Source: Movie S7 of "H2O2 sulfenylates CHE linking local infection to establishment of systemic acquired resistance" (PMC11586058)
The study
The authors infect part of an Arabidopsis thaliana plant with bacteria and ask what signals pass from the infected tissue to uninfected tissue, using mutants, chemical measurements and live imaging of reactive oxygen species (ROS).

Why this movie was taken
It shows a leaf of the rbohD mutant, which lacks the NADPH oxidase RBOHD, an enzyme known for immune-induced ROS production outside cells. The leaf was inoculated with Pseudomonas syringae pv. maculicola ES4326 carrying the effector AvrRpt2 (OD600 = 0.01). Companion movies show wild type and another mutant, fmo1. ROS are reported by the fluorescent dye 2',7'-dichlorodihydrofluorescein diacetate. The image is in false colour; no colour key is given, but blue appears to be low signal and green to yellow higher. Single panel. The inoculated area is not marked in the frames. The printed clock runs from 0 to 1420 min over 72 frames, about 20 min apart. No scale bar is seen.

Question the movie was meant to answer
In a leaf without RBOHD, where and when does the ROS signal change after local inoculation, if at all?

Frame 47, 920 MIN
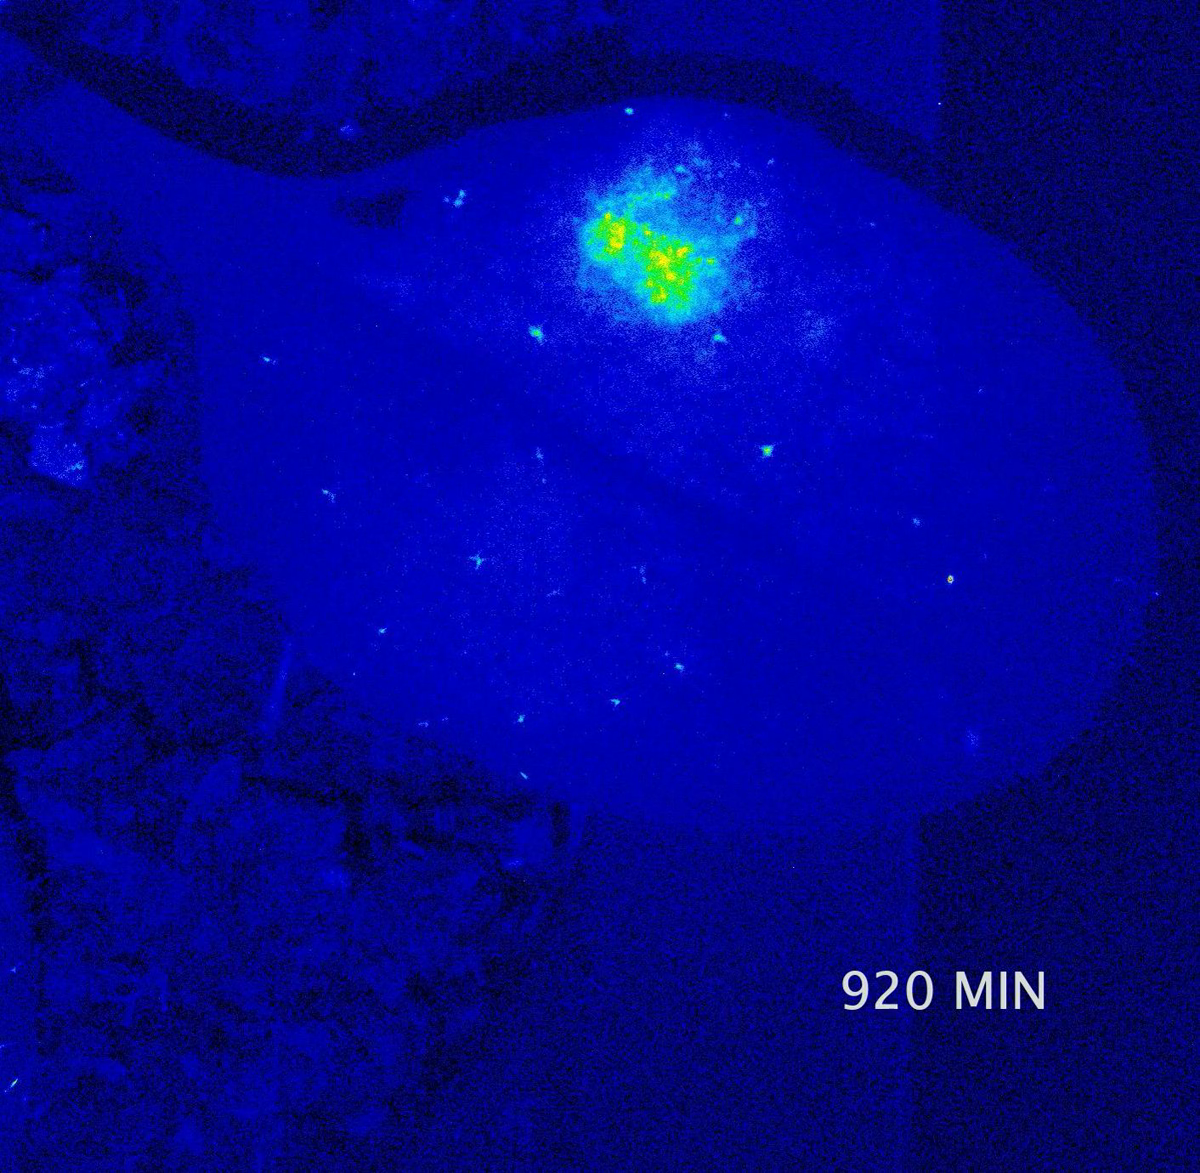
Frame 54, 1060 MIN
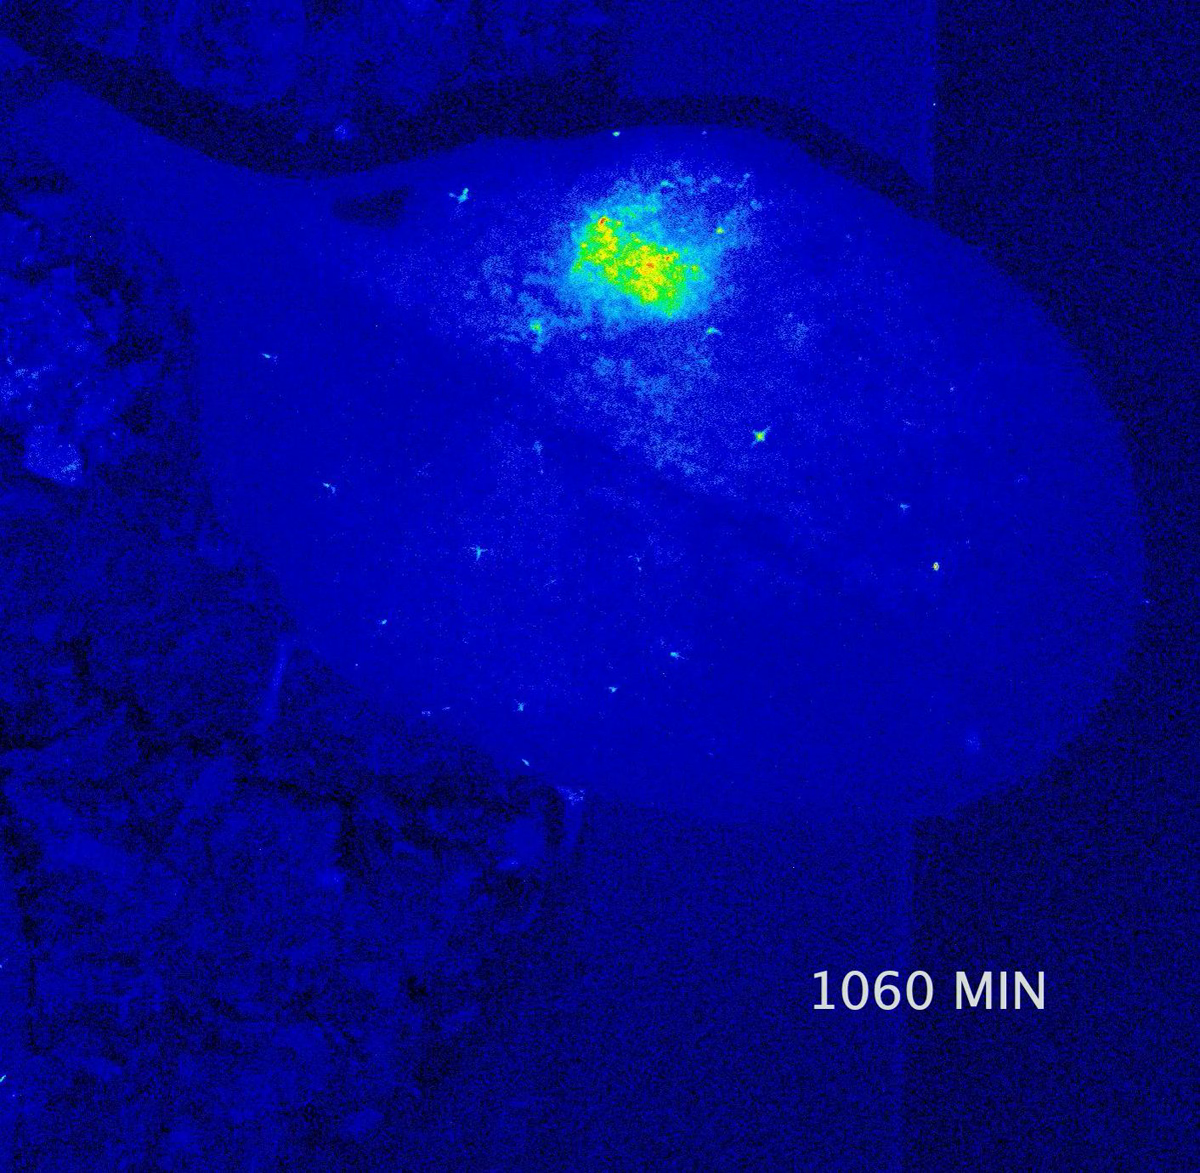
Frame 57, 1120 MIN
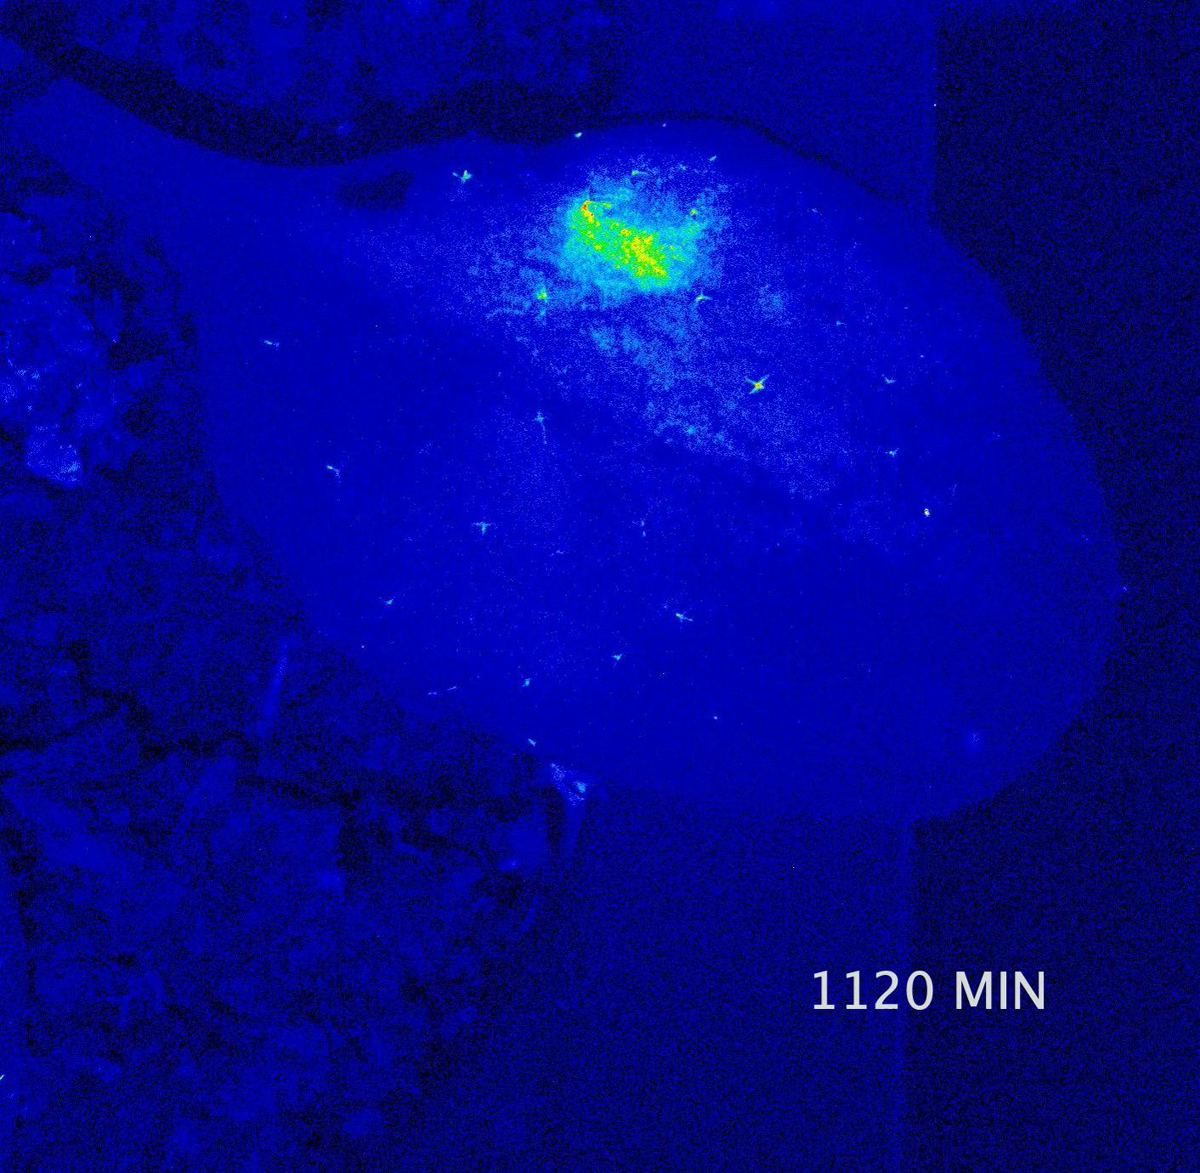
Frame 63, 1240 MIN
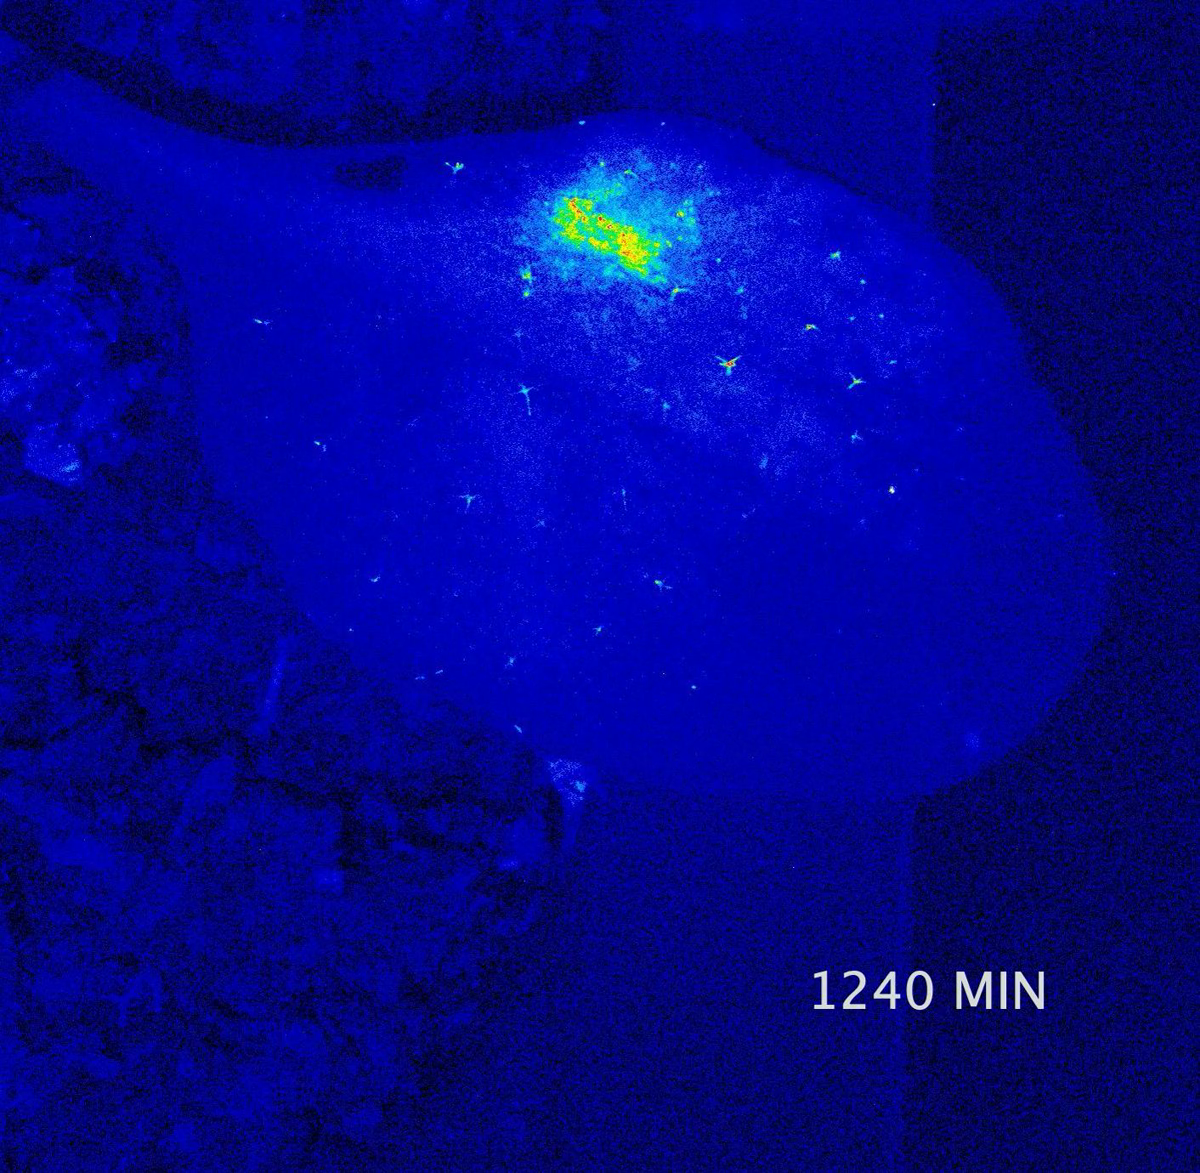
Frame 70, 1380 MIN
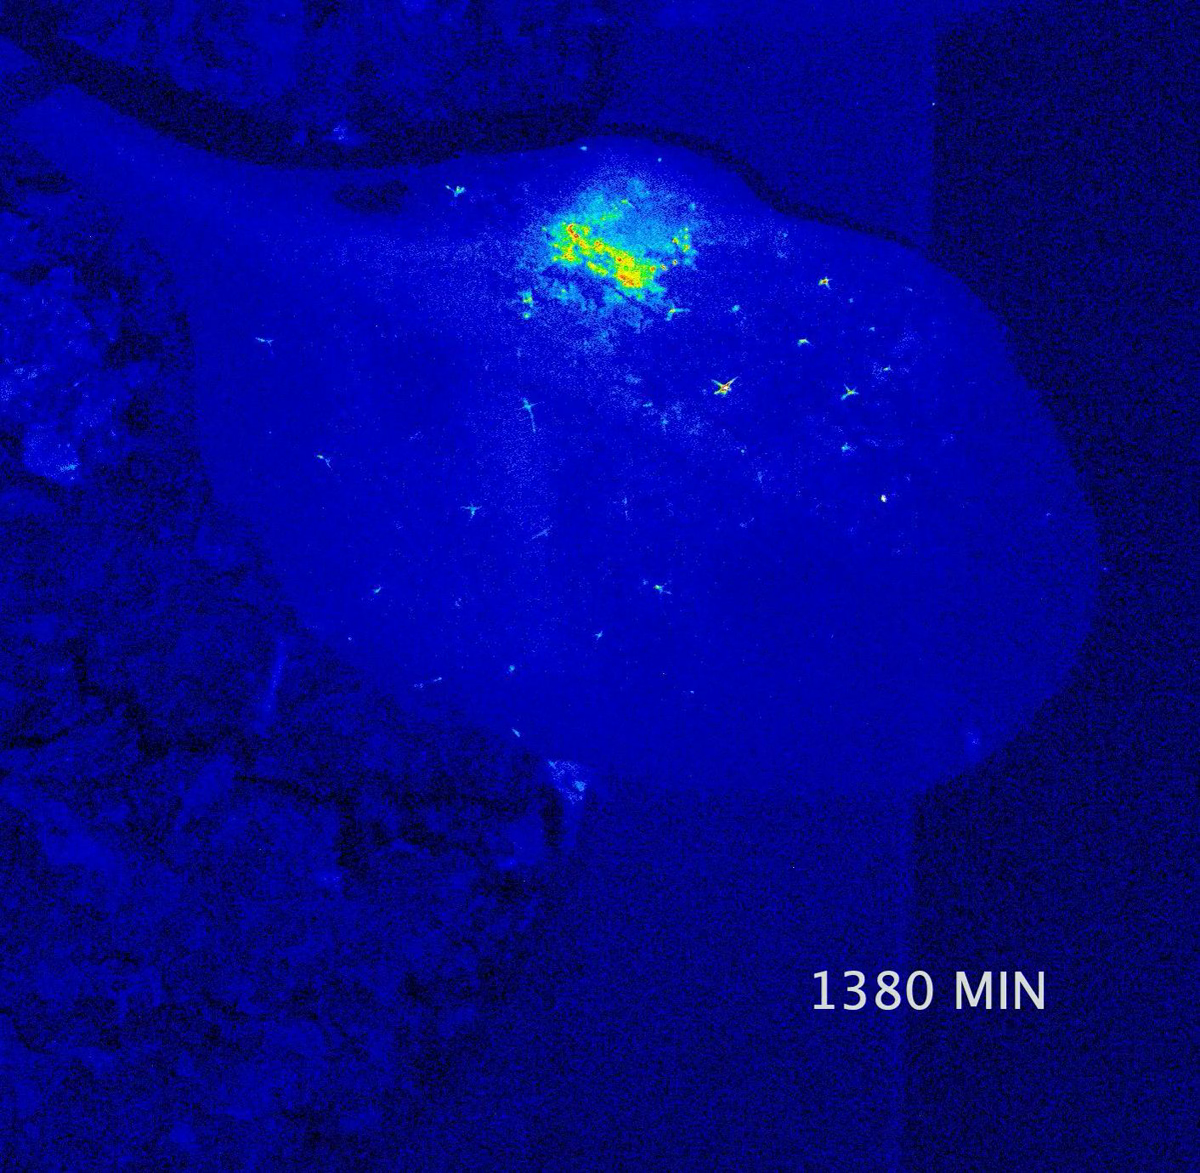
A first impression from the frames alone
A late, outward-moving and transient oxidation occurs without RBOHD, fades in roughly the order it appeared, and stops at the midrib. Seen: mottled dye signal appears on the petiole side of the patch at about 960-1000 min, then toward the midrib, then past the large trichome by 1120-1200 min. Fading starts near the patch soon after 1100 min and later farther out, while the core stays strong. There is no comparable rise across the midrib. Known: RBOHD is usually held to be the main enzyme relaying cell-to-cell ROS waves. Inference: either a slow RBOHD-independent relay or diffusing signal gives each cell group a pulse of a few hours, or a gradient of bacterial dose sets later recognition farther away. The fading is notable because oxidised dye should tend to accumulate. It implies dye loss, leakage or cell death in tissue that was never as bright as the core.

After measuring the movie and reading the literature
Late dye glow accompanies collapse of infected half-leaf
In the single filmed leaf lacking the immune oxidase RBOHD, a weak oxidation-dye signal appears about 16 hours after infection and partly fades within hours while that half of the leaf shrinks in view and buckles; it does not spread as a ring from the bright patch, and faint streaks appear beyond the midrib.

What could not be tested comes first. There is one rbohD movie, with no mock, death stain, bacterial marker or marked infiltration edge, so everything about cause below is inference.

What is seen: from 940-1000 min a mottled signal rises on the petiole side of the patch and between patch and midrib, and the tipward blade follows at 1040-1120 min. In all, 378 of 487 blocks in the inoculated half rose, against 23 of 302 across the midrib. The fade is real but partial: 182 of 378 risen blocks lost more than half their gain by frames 67-69, and 196 did not. In most sectors it continues from 1240 to 1360 min at nearly constant projected area; in one midribward sector area still fell.

The first reader missed what the leaf does. Its inoculated half loses roughly a third of its projected area by 1200 min, while the other half hardly changes until the last frames, and the patch later buckles. Cell death triggered by avrRpt2 is reported to begin 14-18 h after inoculation; this event starts at 16 h. The best reading is residual oxidation during the hypersensitive response, then dye loss. Tipward, however, shrinkage begins before brightening, and area-integrated signal never rises, so that limb may be optical. Midribward it is not: 1.38 times baseline at area 0.97.

Two parts of the claim change. Onset follows position from base and midrib to tip and margin (rho 0.72) more than distance from the core (rho 0.31), and fade order follows rise order only loosely (rho 0.37). A dose or dye-loading gradient would do this without a relay. Nor is the midrib a clean stop: signal tapers over about 40 pixels, and three faint streaks persist in the other half. Creasing could produce them, and the paper's assay found no significant H2O2 rise there at 24 h.

In fmo1 only 16 of 486 risen blocks faded by half, and no fade was seen by eye in wild type. So fading does not follow infection generally, and I cannot say whether it belongs to rbohD or to this leaf.

The paper calls ROS production and transport compromised in rbohD, and Fig. 4D shows residual local signal in what looks like another leaf. What remains new is the timing, partial fade, order and shrinkage in one leaf. The decisive test is several rbohD leaves, with and without bacteria, with marked edges, a ratiometric sensor and a death stain.

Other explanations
1. Changed viewing angle or contraction concentrates the fluorescence: about 18% as main cause, more in the tipward sectors. For: integrated tipward signal never rises; tipward shrinkage begins before brightening; the WT right-edge strip brightened from 267 to 298 as that leaf folded. Against: the midribward 50-110 px zone reached 1.38 times baseline at area 0.97; across 286 blocks, brightness gain correlated with LESS shrinkage (rho 0.19-0.45 in 4 of 4 frames); WT folding halved the lower blade area with median net signal 78.7 to 77.0; mottle is new texture.
2. Slow RBOHD-independent relay from the patch: about 12%. For: staggered onset from base and midrib to tip and margin. Against: weak dependence on distance from the patch and no difference between the two nearest distance classes; a dose or loading gradient predicts the same order.
3. Diffusion or vascular transport of ROS or oxidised dye from the core: about 8% for the main signal, more for the streaks. For: streaks are vein-like and persist. Against: a discrete mottled patch near the midrib is not a smooth gradient from the core.
4. Lamp, exposure or display drift: about 2%. Against: soil moved by under 3 units and the other half stayed at 0.99-1.02 of baseline. For: the 'holder' background strip rose by 10 units from about 1000 min, unexplained but well below the main rises.

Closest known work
Nearest: PMC11586058 (source, opened). Same: residual mottled local signal in rbohD in Fig. 4D. Left as new here, in 1 leaf: timing, partial fade, non-radial order, simultaneous shrinkage, and faint streaks beyond the midrib.
PMC3974866 (passages opened): avrRpt2 cell death from about 14-18 h; DNA damage after avrRpt2 persists in atrbohD and atrbohDF. It also states that infection ROS is nearly eliminated in atrbohD, which speaks against a large residual burst. No leaf imaging of this kind in the passages read.
PMC10069903 (passages opened): cytosolic H2O2-sensor oxidation largely independent of RBOHD and RBOHF. Differs: PAMP responses within hours, no leaf-scale spread.
PMC3902764 (passages opened): avrRpm1 at moderate dose raises ROS from 6 hpi, maximum at 10 hpi, cell death at 24 hpi, with H2DCF-DA used as ROS stain. Differs: wild type and p5cdh, another effector, no spatial map.
PMC13240747 (passages opened): a salicylic acid wave ahead of a spreading pathogen; another molecule and sensor.
PMC4341508 (passages opened): DCF device; no rbohD passage found.
PMC117592 (Torres 2002): could not be opened, so the most relevant older rbohD ROS work is unchecked. Nine searches were made and cannot establish absence.

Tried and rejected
Repeated or spliced frames: successive differences 5.8-8.4, none zero. Saturation: under 0.2% of pixels near the top of the scale. Simple spot tracking jumped between spots and onto soil; replaced by flow checked on selected trichomes. Radial wave from the patch: weak. Pure optical concentration: fails midribward and in block correlations, not excluded tipward. WT fold as a tilt control: equivocal, median unchanged but edge strip brighter. Vein-like signal in WT was seen by eye and not measured; a small WT other-half region only went from 282 to 293. Brightening of trichomes in the inoculated half (e.g. 264 to 837) is not claimed, because view angle and local matching changed. Luciferase movies S3-S6 not opened because the readout differs.

